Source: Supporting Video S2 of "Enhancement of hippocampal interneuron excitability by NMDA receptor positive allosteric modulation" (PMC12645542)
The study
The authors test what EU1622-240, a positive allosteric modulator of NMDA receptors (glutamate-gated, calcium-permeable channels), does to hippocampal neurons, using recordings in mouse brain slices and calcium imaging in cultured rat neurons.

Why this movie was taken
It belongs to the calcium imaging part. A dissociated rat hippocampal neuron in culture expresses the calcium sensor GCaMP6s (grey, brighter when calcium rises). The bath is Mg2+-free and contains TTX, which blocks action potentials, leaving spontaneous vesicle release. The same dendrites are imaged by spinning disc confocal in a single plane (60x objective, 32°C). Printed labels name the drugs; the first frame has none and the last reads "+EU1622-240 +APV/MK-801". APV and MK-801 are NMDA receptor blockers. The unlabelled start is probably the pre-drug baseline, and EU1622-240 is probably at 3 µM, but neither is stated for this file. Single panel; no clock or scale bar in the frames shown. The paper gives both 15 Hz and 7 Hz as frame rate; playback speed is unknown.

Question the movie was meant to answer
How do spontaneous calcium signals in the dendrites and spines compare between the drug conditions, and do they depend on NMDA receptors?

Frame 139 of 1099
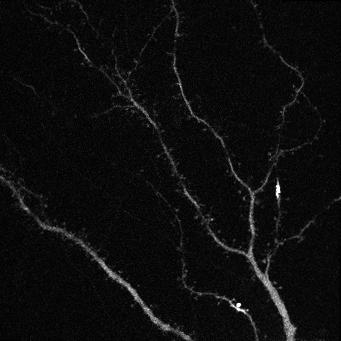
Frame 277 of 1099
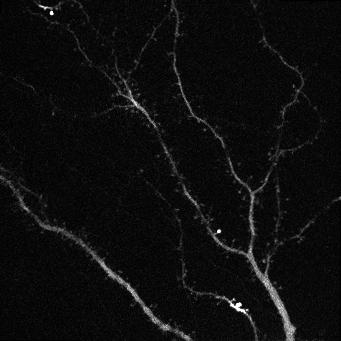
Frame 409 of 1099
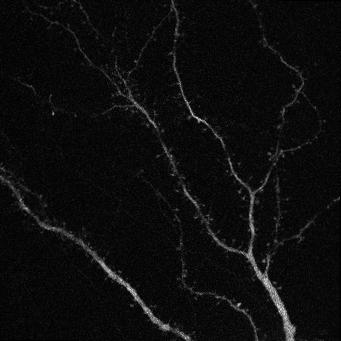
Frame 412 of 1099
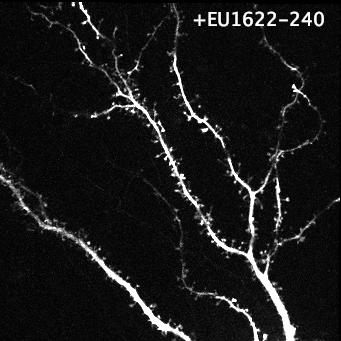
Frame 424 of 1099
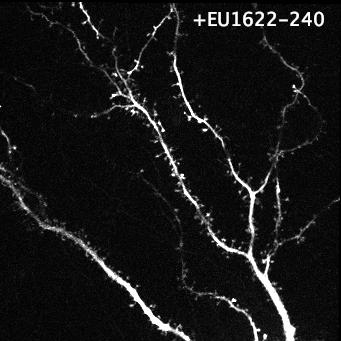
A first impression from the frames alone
A trunk site that flares briefly in baseline seems to be where the full-width calcium front later starts. Seen: in the sheets a short piece of this trunk is brighter at frames 32 and 189, before any drug label and with no clearly lit spine. At about the same place, the trunk saturates across its full width by 785–790 under EU1622-240, and one edge advances toward the thinner end. The notes describe the late front but do not link it to the baseline flares. Inference: one fixed site may start calcium signals in the thick shaft, such as a shaft synapse, an out-of-plane spine, an ER release cluster or a voltage-gated channel cluster. The modulator would then turn a local flare into a spreading signal. A large trunk volume is hard to saturate from one spine, and the slow edge is unlike an electrical spike. All of it stops under APV/MK-801, so NMDA receptors probably gate it.

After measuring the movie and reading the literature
Baseline dendrite flare does not launch late wave
One tiny spot on a thick nerve-cell branch flashes twice at exactly the same place before any drug, but the one large calcium wave seen there later under the drug starts about 6 µm away and only passes over that spot.

Two tests that the link needs came out against it on this trunk: the late front does not start at the flare site, and drug events there do not favour baseline sites. A z-stack, store block and voltage recording cannot be run from the movie.

The flares are real. Two of two noted flares sit at S=170, around frames 21-41 and 177-199, while the rest of the trunk is unchanged. Each rises in 2-4 frames by 31-39%, starts as a spot under 2 µm wide, broadens as it fades, and has no lit spine beside it. Duration fits other active sites on this neuron, though the second is at the upper quartile. I infer one synapse on the shaft, or on a spine hidden by it, releasing twice.

The late front under EU1622-240 is also real, but is first seen at S 184-194 at frame 773, about 6 µm nearer the thick end, and reaches S=170 only at about frame 780. Registration is within a quarter pixel. Its brightest point steps from 187 to 177 to 162, and a spine near 161 lights. That suggests neighbouring inputs adding up. Against plain diffusion, its edge does not slow; store release therefore stays possible and untested. The recording stops at 789, so the end is unseen.

One of 24 drug-event starts on this trunk lies within 6 px of S=170, about chance, and 1 of 7 large ones lies near any baseline site (shuffle p=0.46). A full-width event spreads along the same trunk at frames 61-97 with no drug.

Video S1, one other neuron, is mixed. On its apical branch 10 of 11 large drug events start near baseline-active sites, against 34% expected, which favours the general idea of preferred launch sites; but these are few sites, one at least a spine, and 2 large events occur before drug. On the basal trunk the biggest drug wave starts at a place with no detected baseline flare and slows as diffusion would.

The paper measures resolved spines only. No shaft event appears on this trunk under APV/MK-801, so NMDA-receptor dependence is consistent. Nearest work: Metzbower and colleagues found spine events in Mg-free medium insensitive to store block; Reese and Kavalali found store amplification in normal Mg2+. The reply says nimodipine was present, which argues against L-type spikes.

Verdict: real flares, wrong link on this trunk, probably ordinary synaptic events.

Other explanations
1. One fixed shaft site seeds both flare and late front on this trunk: about 5%. Against: 6 µm offset, 1 of 24 drug starts near it, front arrives about 8 frames late. For the general idea: Video S1 apical branch, 10 of 11 large drug events near baseline sites; but large spreads occur before drug too, so the drug is not shown to be the switch.

2. Regenerative store release carries the late front: about 17%. For: non-slowing edge at 6-14 µm/s. Against: stepwise peaks, few frames, no store block. In a similar Mg-free assay, ryanodine, thapsigargin, DNQX and nifedipine left spine events unchanged (PMC6541874), but that did not test shaft waves.

3. NMDA plateau or L/T-type dendritic spike: about 3%. Against: slow micron-scale edge; the authors' reply says nimodipine was present, though the published text does not contain the word. T-type channels are untested.

4. Focus, drift or display artefact: below 2% for flares and front. Brightness steps between segments at 409/411 and 789/791, and saturation, limit amplitude comparisons.

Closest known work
Nearest opened: PMC6541874 (Metzbower et al. 2019; passages read). Same: rat hippocampal culture, 0 Mg, TTX, GCaMP6f, spontaneous NMDAR events mapped to single synapses; store, AMPA and L-type blockers left amplitude unchanged. Differs: events reported as isolated in spines without dendritic rise; no modulator.
- PMC4534843 (Reese & Kavalali 2015; passages read). Same: TTX, NMDAR-dependent spontaneous transients in dendritic regions, store-amplified, insensitive to nimodipine. Differs: physiological Mg2+, no modulator; no start-point map in passages read.
- Abstract openings only: PMC4593176 (shaft synapses in dopamine neurons), PMC5148599 (same-synapse NMDAR events), PMC6045568 (model of store-driven waves).
- A Lee/Béïque paper on dendritic amplification was searched for and not found; a lead from memory only.
Left as new: only a description of shaft-wide spreads and their start points in these two neurons, not a mechanism.

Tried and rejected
- Drift or refocus as cause of flares or offset: within 0.25 px.
- Better-focused shaft: rejected, flares are transient and local.
- Duplicated or spliced frames: no repeats; only the label changes at 409/411 and 789/791.
- Start-site re-use on this trunk: not found (p=0.46; 1 of 7 large events).
- Start-site re-use on Video S1 apical branch: found (median 5 vs 11 px by circular shift, p=0.013; 10 of 11 large events). Goes against a blanket rejection; pools spine and shaft events, and events at one site are not independent.
- Diffusion-like slowing of the late front: not found.
- Earlier wording that most active sites look like spines: dropped; 30 of 50 are shaft-like.
- Positive control: the same detector finds the S=170 flares and the S=236 event, and none under APV/MK-801.
- Every second frame was kept, so timing is +/-2 frames; Video S1 distances are in px, scale not established.

